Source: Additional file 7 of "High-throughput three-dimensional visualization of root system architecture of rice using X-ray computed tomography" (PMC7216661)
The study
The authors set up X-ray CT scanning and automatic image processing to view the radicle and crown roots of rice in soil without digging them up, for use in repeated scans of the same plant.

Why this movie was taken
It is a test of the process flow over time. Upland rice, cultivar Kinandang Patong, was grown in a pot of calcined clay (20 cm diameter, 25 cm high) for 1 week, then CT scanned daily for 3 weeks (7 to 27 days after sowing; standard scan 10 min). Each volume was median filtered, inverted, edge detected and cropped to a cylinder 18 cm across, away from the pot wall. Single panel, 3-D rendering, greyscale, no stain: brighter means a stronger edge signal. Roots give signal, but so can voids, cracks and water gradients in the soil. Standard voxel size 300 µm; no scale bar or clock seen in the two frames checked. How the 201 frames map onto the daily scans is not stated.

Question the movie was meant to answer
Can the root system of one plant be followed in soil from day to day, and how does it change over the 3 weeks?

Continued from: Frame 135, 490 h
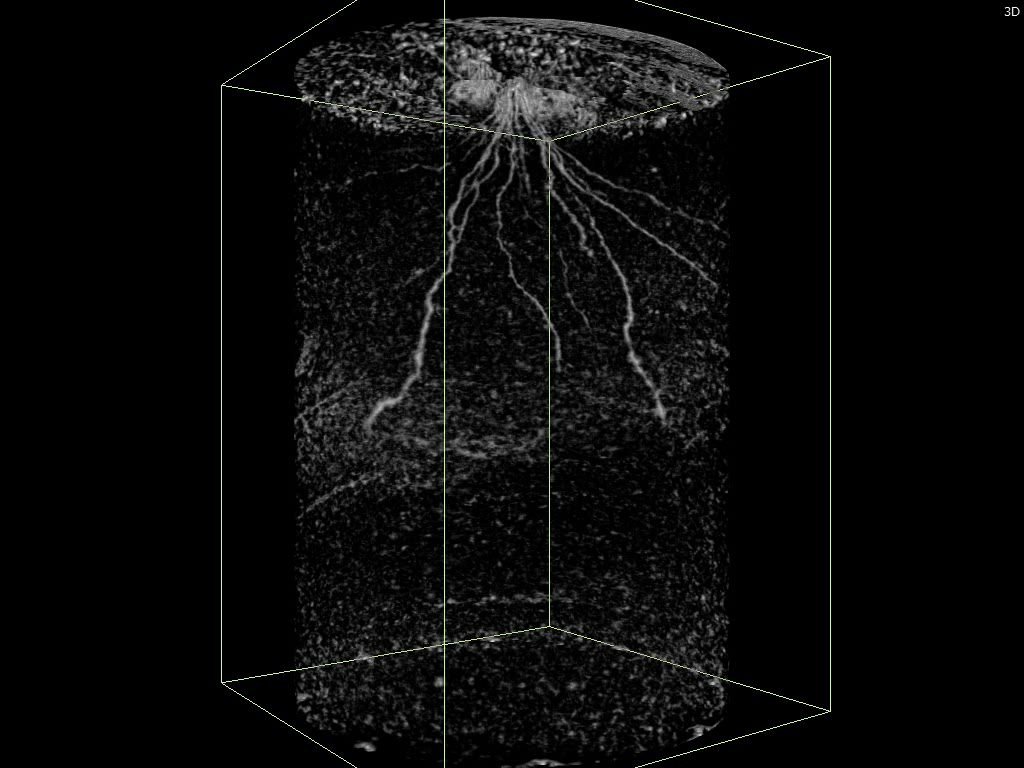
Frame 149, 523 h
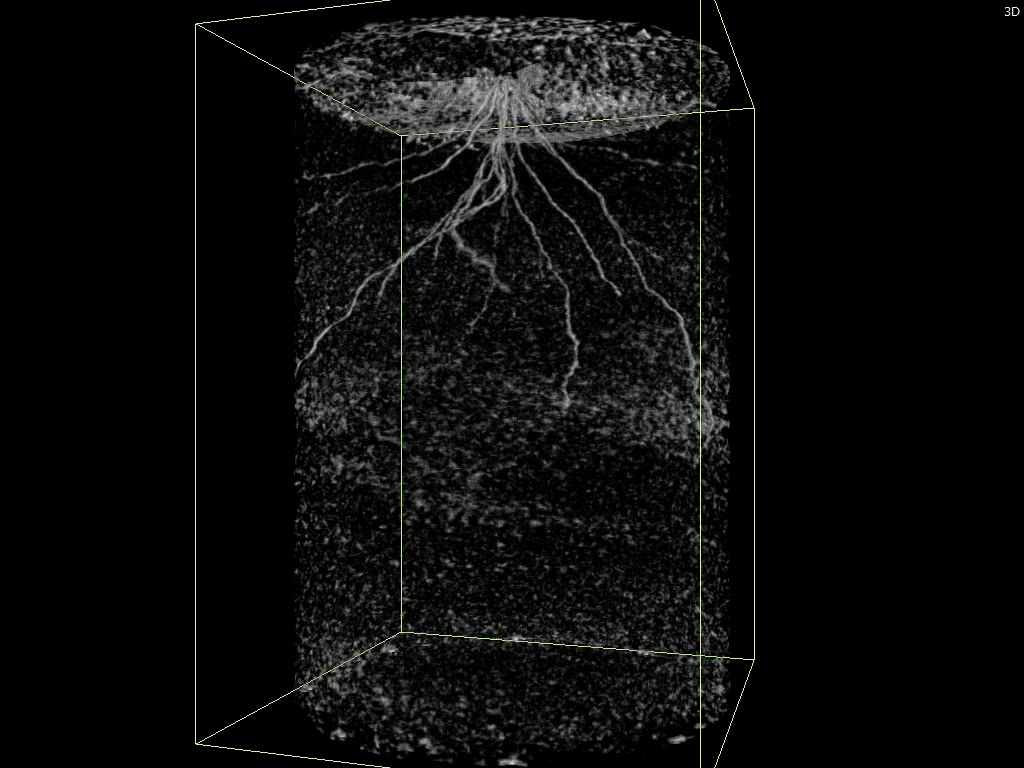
The crown-root system gains mostly in its upper tier, which becomes denser and wider, while the deepest root creeps on. That root keeps its sideways bend, so the turn is a real change of course, and its end moves down by only about half a centimetre to a centimetre. Mechanical resistance or a moisture step at the mid-depth band could redirect and slow the tip, yet thin distal growth may still be lost in the soil signal.

Near the surface, more shallow axes can be traced from the crowded stem base by 518 to 523 h, some reaching the side of the scanned cylinder. They are probably younger crown roots, which would add topsoil uptake, although the new viewing side also reveals existing ones.

A strand that doubles back inward appears at 518 h and is clearer at 523 h. At 432 h, when the pot was seen from nearly this side, no such strand was present, so it is new. It strengthens as the next daily scan dissolves in, as expected of a root whose tip is growing through an obstacle-forced bend, but a crack remains possible until its link to the stem base is traced. The bent deep root looks thinner after turning away from the viewer, which supports perspective over true thickening.

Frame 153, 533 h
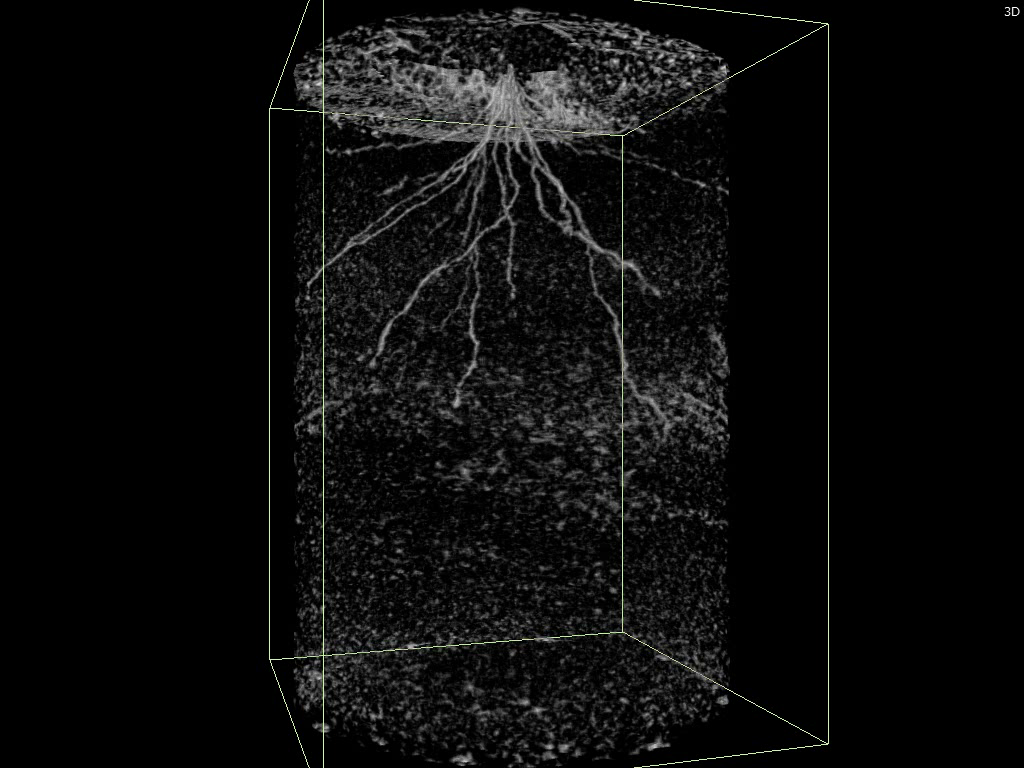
The crown-root system cannot show growth over these 10 h, because they are dominated by a single daily scan; the turning view instead reveals the paths of roots already made. The deep central root still ends just past half the soil depth, close to the side of the scanned cylinder, and a shorter neighbour still ends at about a third.

The strand that doubles back can now be followed, apparently continuously, from the stem base through a hook and then obliquely outward. This makes the crack I left open at 523 h unlikely. Its tip was probably forced aside by a clay particle, with unequal cell expansion in the elongation zone making the bend; expanded cells cannot straighten, so the detour stays in the root. It now ends near the cylinder's side, where it may simply leave the scanned volume.

The deepest root also veers sideways within the mid-depth soil band, keeping its distance from the pot's axis, consistent with resistance or a moisture step there. The bundle crowded together at 523 h separates into individual roots, so it was projection overlap rather than branching.

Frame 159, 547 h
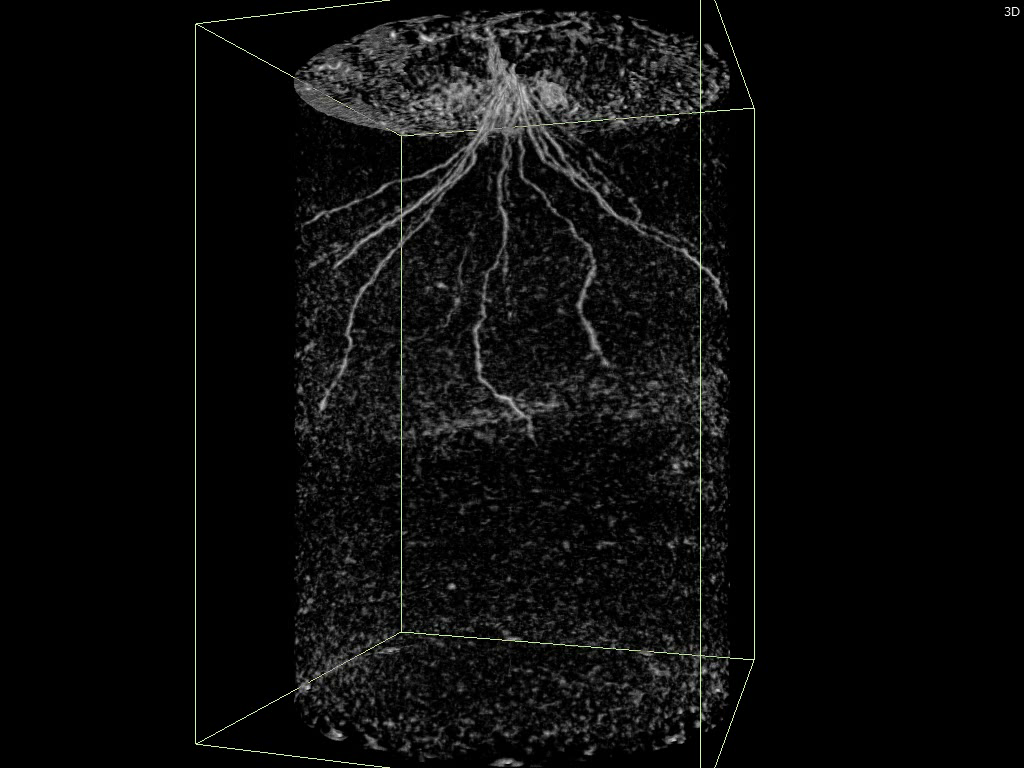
The crown-root system shows little extension in these 14 h; its deep roots keep their paths, and the deepest end moves down only slightly as the view turns. The hooked root of 533 h swings to the side of the scanned cylinder, where its end lies. The S-shaped root now facing the viewer is a different one: it is one of the two oldest long axes, ending a little above half depth, and it has kept that end since about 410 h. Its bends run in three dimensions. Repeated deflection by clay particles followed by gravitropic correction would probably leave such a path.

By 547 h the deepest root veers abruptly near the mid-depth soil band, crosses it obliquely, then steepens just beneath. That fits a partial barrier or moisture step that turned and slowed the tip without stopping it, after which auxin-driven gravitropism redirected it downward; overlap in projection could exaggerate their contact. The other deep axis ends at about the same level, at the cylinder's side.

An outer root reaches the side of the scanned cylinder, so its growing tip may lie outside the crop. A thin strand inside the system keeps its end depth through the turn, favouring a fine root over speckle, although its upper connection is lost.

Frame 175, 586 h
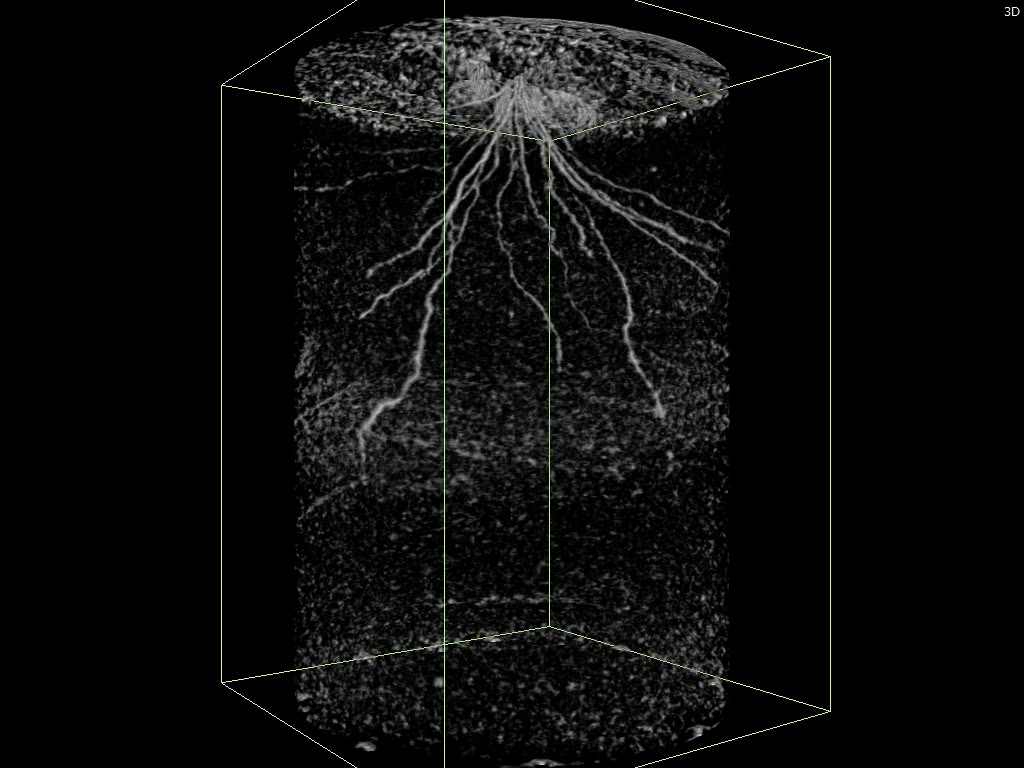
The crown-root system now seems to add mostly shallow and intermediate roots, while deep advance is slight. By 586 h the deep axis that bent at the mid-depth band has turned steeply down beneath it, ending clearly below half the soil depth. This root swings from the far to the near side of the pot, so perspective explains much of the gain, but some slow extension is plausible. The tip was probably redirected rather than stopped.

The second deep root holds its end depth. Its tip looks swollen at 574 to 578 h; roots in compacted soil can thicken through ethylene, but the swelling slims as the view turns, favouring a final segment seen end-on.

Several shorter roots end at about a quarter to a third of the depth, probably younger crown roots. Faint, almost horizontal ones reach the cylinder's side, extending topsoil uptake, though the turn may only reveal them. The apparent fork at 574 h separates by 578 h, so it was a crossing. The oblique line beside the deepest tip is probably a soil boundary.

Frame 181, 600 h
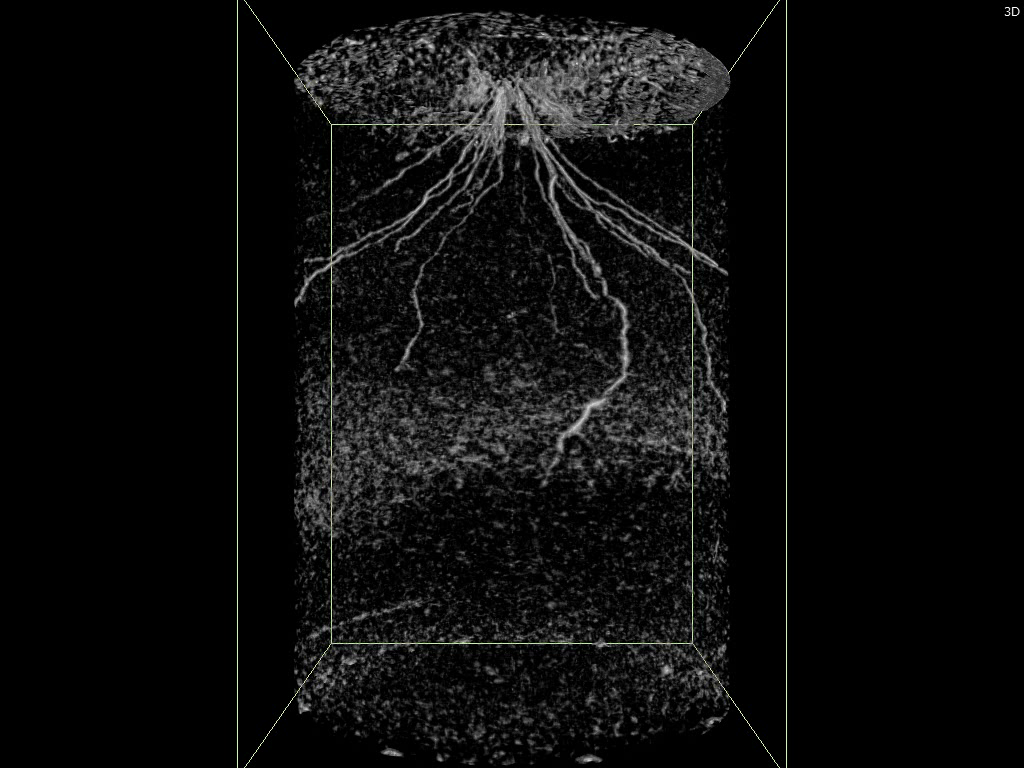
The deepest root keeps advancing slowly. It holds its bends as it sweeps across the near side of the pot, and between 586 and 600 h its steep final segment lengthens by about half a centimetre, ending at nearly two-thirds of the soil depth. Seen from this same side four days earlier it ended at just over half, so the slight gain I allowed at 586 h is real. Several shorter roots hold their depths.

The second deep root swings to the side and by 595 to 600 h runs into the edge of the scanned cylinder. Its constant end depth is therefore probably where it leaves the crop, not where its meristem stopped, and the "swollen tip" may have been the root's cut end.

The deepest root ends near the lower edge of the mid-depth band, whose signal now also spreads deeper. Its final segment looks more oblique from here. Its tip probably turned and slowed in a moisture or packing step and is now emerging from it. A very faint thread continues below this end at 595 to 600 h; it could be a thinner distal part of the root, or aligned soil texture.

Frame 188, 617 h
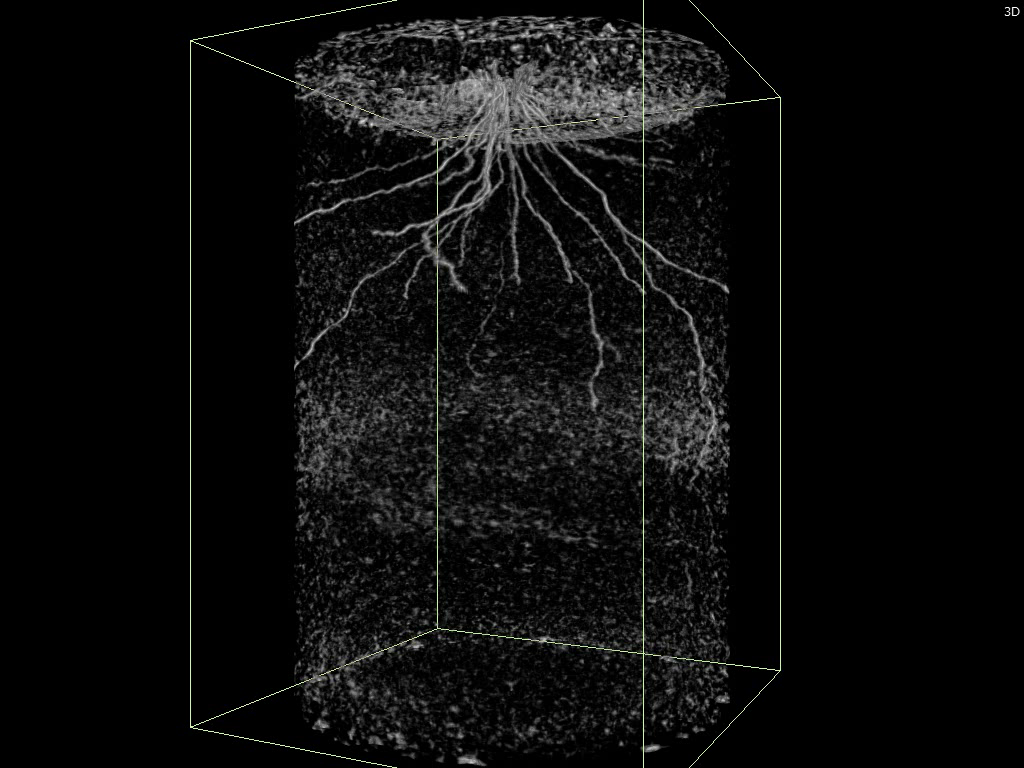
The crown-root system divides the soil between its axes, and something new appears far below them. At least a dozen roots fan from the stem base by 617 h, several ending at a quarter to a third of the depth. They are probably younger crown roots, which would draw on the soil between older axes.

By 617 h a faint curved strand fades in at about four-fifths of the soil depth, near the side of the scanned cylinder, as a new daily scan takes over. It has no visible link to the roots above. A crown root that left the scanned volume higher up and grew down along the pot wall could reappear this way; a crack is also possible.

The deepest traced root keeps its end depth near the bottom of the mid-depth band. Short strands beside it could be laterals, but soil texture there looks similar. The second deep root's end moves inward just as a point on the cylinder's side should, supporting an exit from the crop rather than a stopped meristem.

The sharply kinked root returning to view by 610 h is the one that hooked back at 523 h. Its preserved bend shows that one root can be followed over days. A faint inner root keeps the end it has had for days, so it seems to have stopped.

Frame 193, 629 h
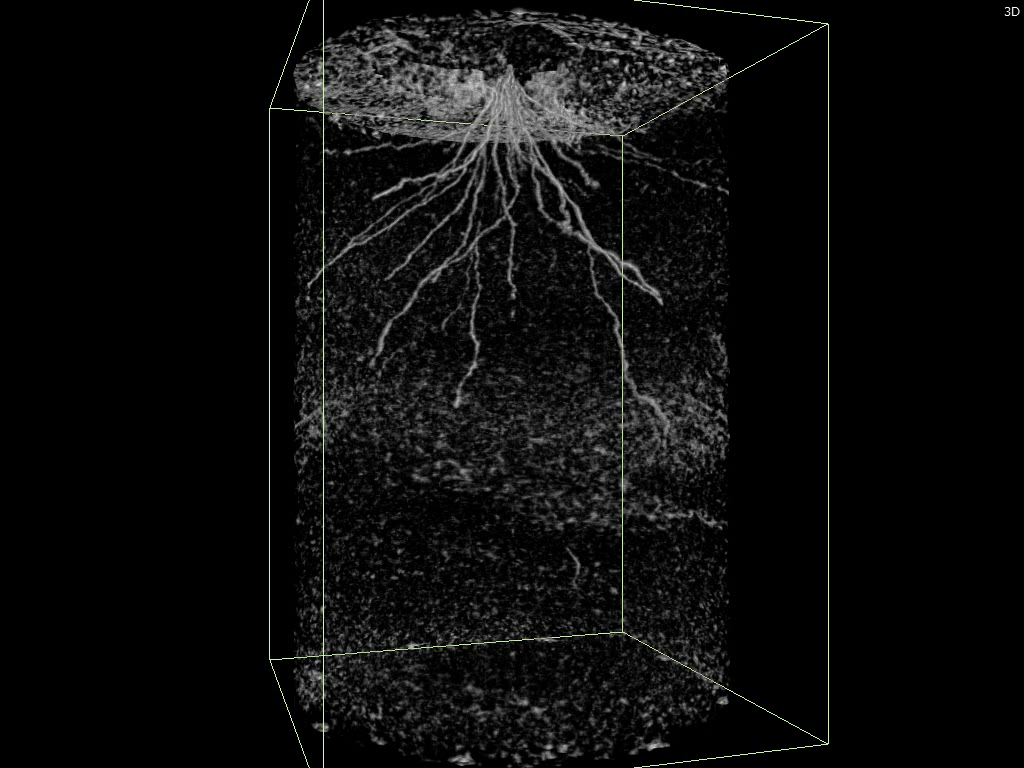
The crown-root system shows no clear extension of its traced roots over these 12 h. The turning view instead suggests that its true spread is wider than the traceable roots imply. Three outer roots that met the side of the scanned cylinder at 617 h now seem to end inside the outline, but their ends move just as points on the cylinder wall should. These are probably exits from the crop, so their meristems may still be growing beyond it.

The hooked root keeps its bends and end depth as it swings past a straighter neighbour; their apparent joining at 629 h is overlap. The middle axis also holds its depth. The deepest root seems shorter, but it turns to the far side and its thin distal part fades into the mid-depth band, so dieback is not shown.

The curved deep strand is now distinct, running from about four-fifths to nine-tenths of the soil depth. It turns with the pot, so it is a real object, and from this same side four days earlier nothing was there. Its recent arrival favours a root tip that has just grown into the scanned volume over an old crack, although a newly opened crack would also be new.

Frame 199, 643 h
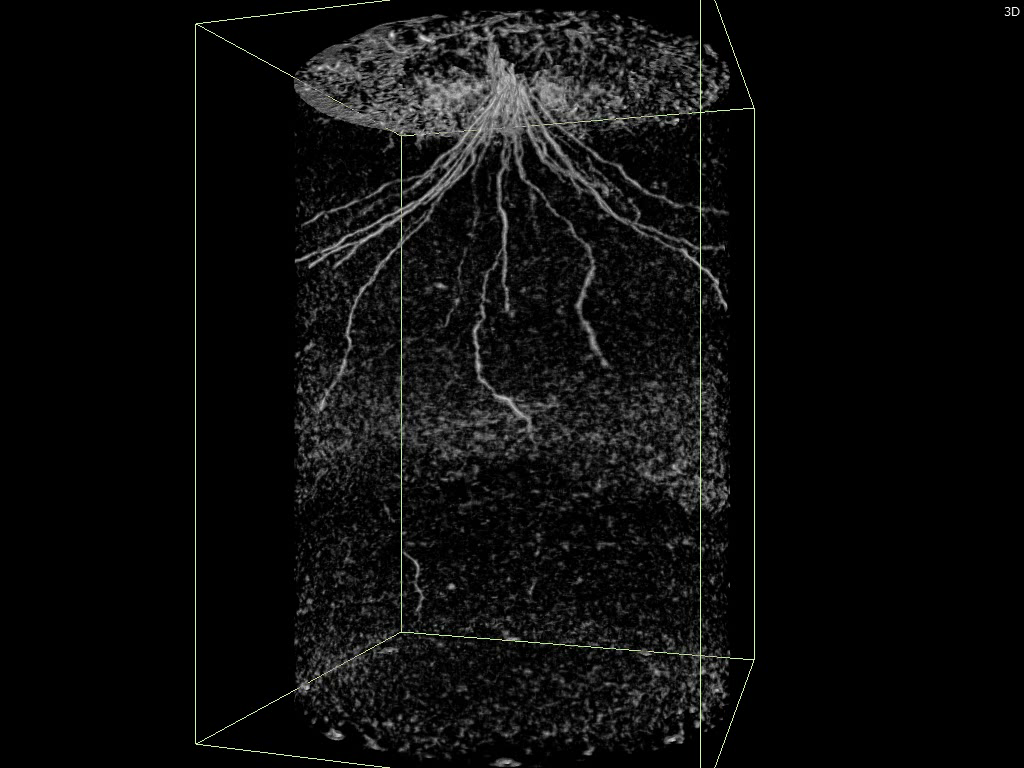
The plant is still growing deep, even though its traced upper axes hold their ends. The isolated deep strand lengthens at its lower end by about a centimetre between the two daily scans that make up these frames, becoming a continuous S-curve, while the soil around it does not brighten to match. Stepwise advance at one end is what a growing root tip does, so I now favour a root over a crack. The strand turns like something near the cylinder's side, and its upper part leans back toward that side. It is probably a crown root that left the crop higher up, followed the pot wall and re-entered. In a related rice line in a smaller pot, crown roots did grow down along the wall to the pot bottom (PMC9889367).

A second, beaded thread becomes visible by 641 to 643 h directly below the end of the deepest root, in deep soil. It could be that root's thin continuation, which would mean it has gone much farther than its traced end.

The deepest root stays traceable to the mid-depth band across the far side, so its apparent shortening by 629 h was lost contrast, not dieback. The axes that seemed joined then separate at once, and a wavy root crosses in front of the deepest axis at 638 h and parts from it by 641 h, again overlap rather than branching. The ends of several long axes swing widely at constant depth, which places them near the cylinder's side.

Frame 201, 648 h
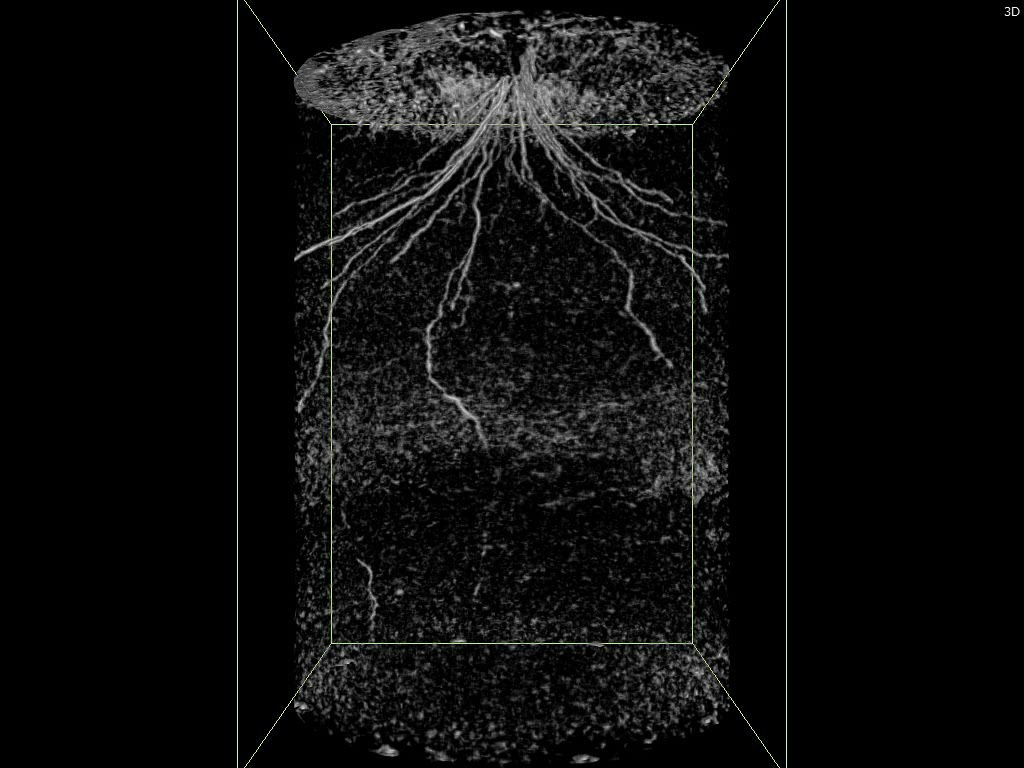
The root system ends its third week still reaching downward. The deepest root can be traced continuously only to about the bottom of the mid-depth band, but a beaded thread stands directly below its end, and the separate wavy strand near the cylinder's side now runs to more than nine-tenths of the soil depth. The strand turns in step with a faint fragment above it, which leans toward the side where the second deep root left the scanned volume, so a root that followed the pot wall is the likeliest reading; its upper part is not seen, and the link is a guess.

The kinked root keeps its bends and end depth. Where hooked and kinked roots seem to join at 648 h, they move in opposite directions as the view turns, so this is overlap. A shorter root near the outer bundle becomes separately traceable, probably exposed rather than newly grown.

Overall, one thin axis became at least a dozen crown roots, continuous past half depth and probably present close to the pot floor. Successive initiation and tip growth built this system, while gravitropism and soil obstacles probably shaped it. Preserved bends make individual thick roots followable from scan to scan; fine laterals and growth outside the crop are not, so the late plateau of the thick axes does not mean growth stopped.

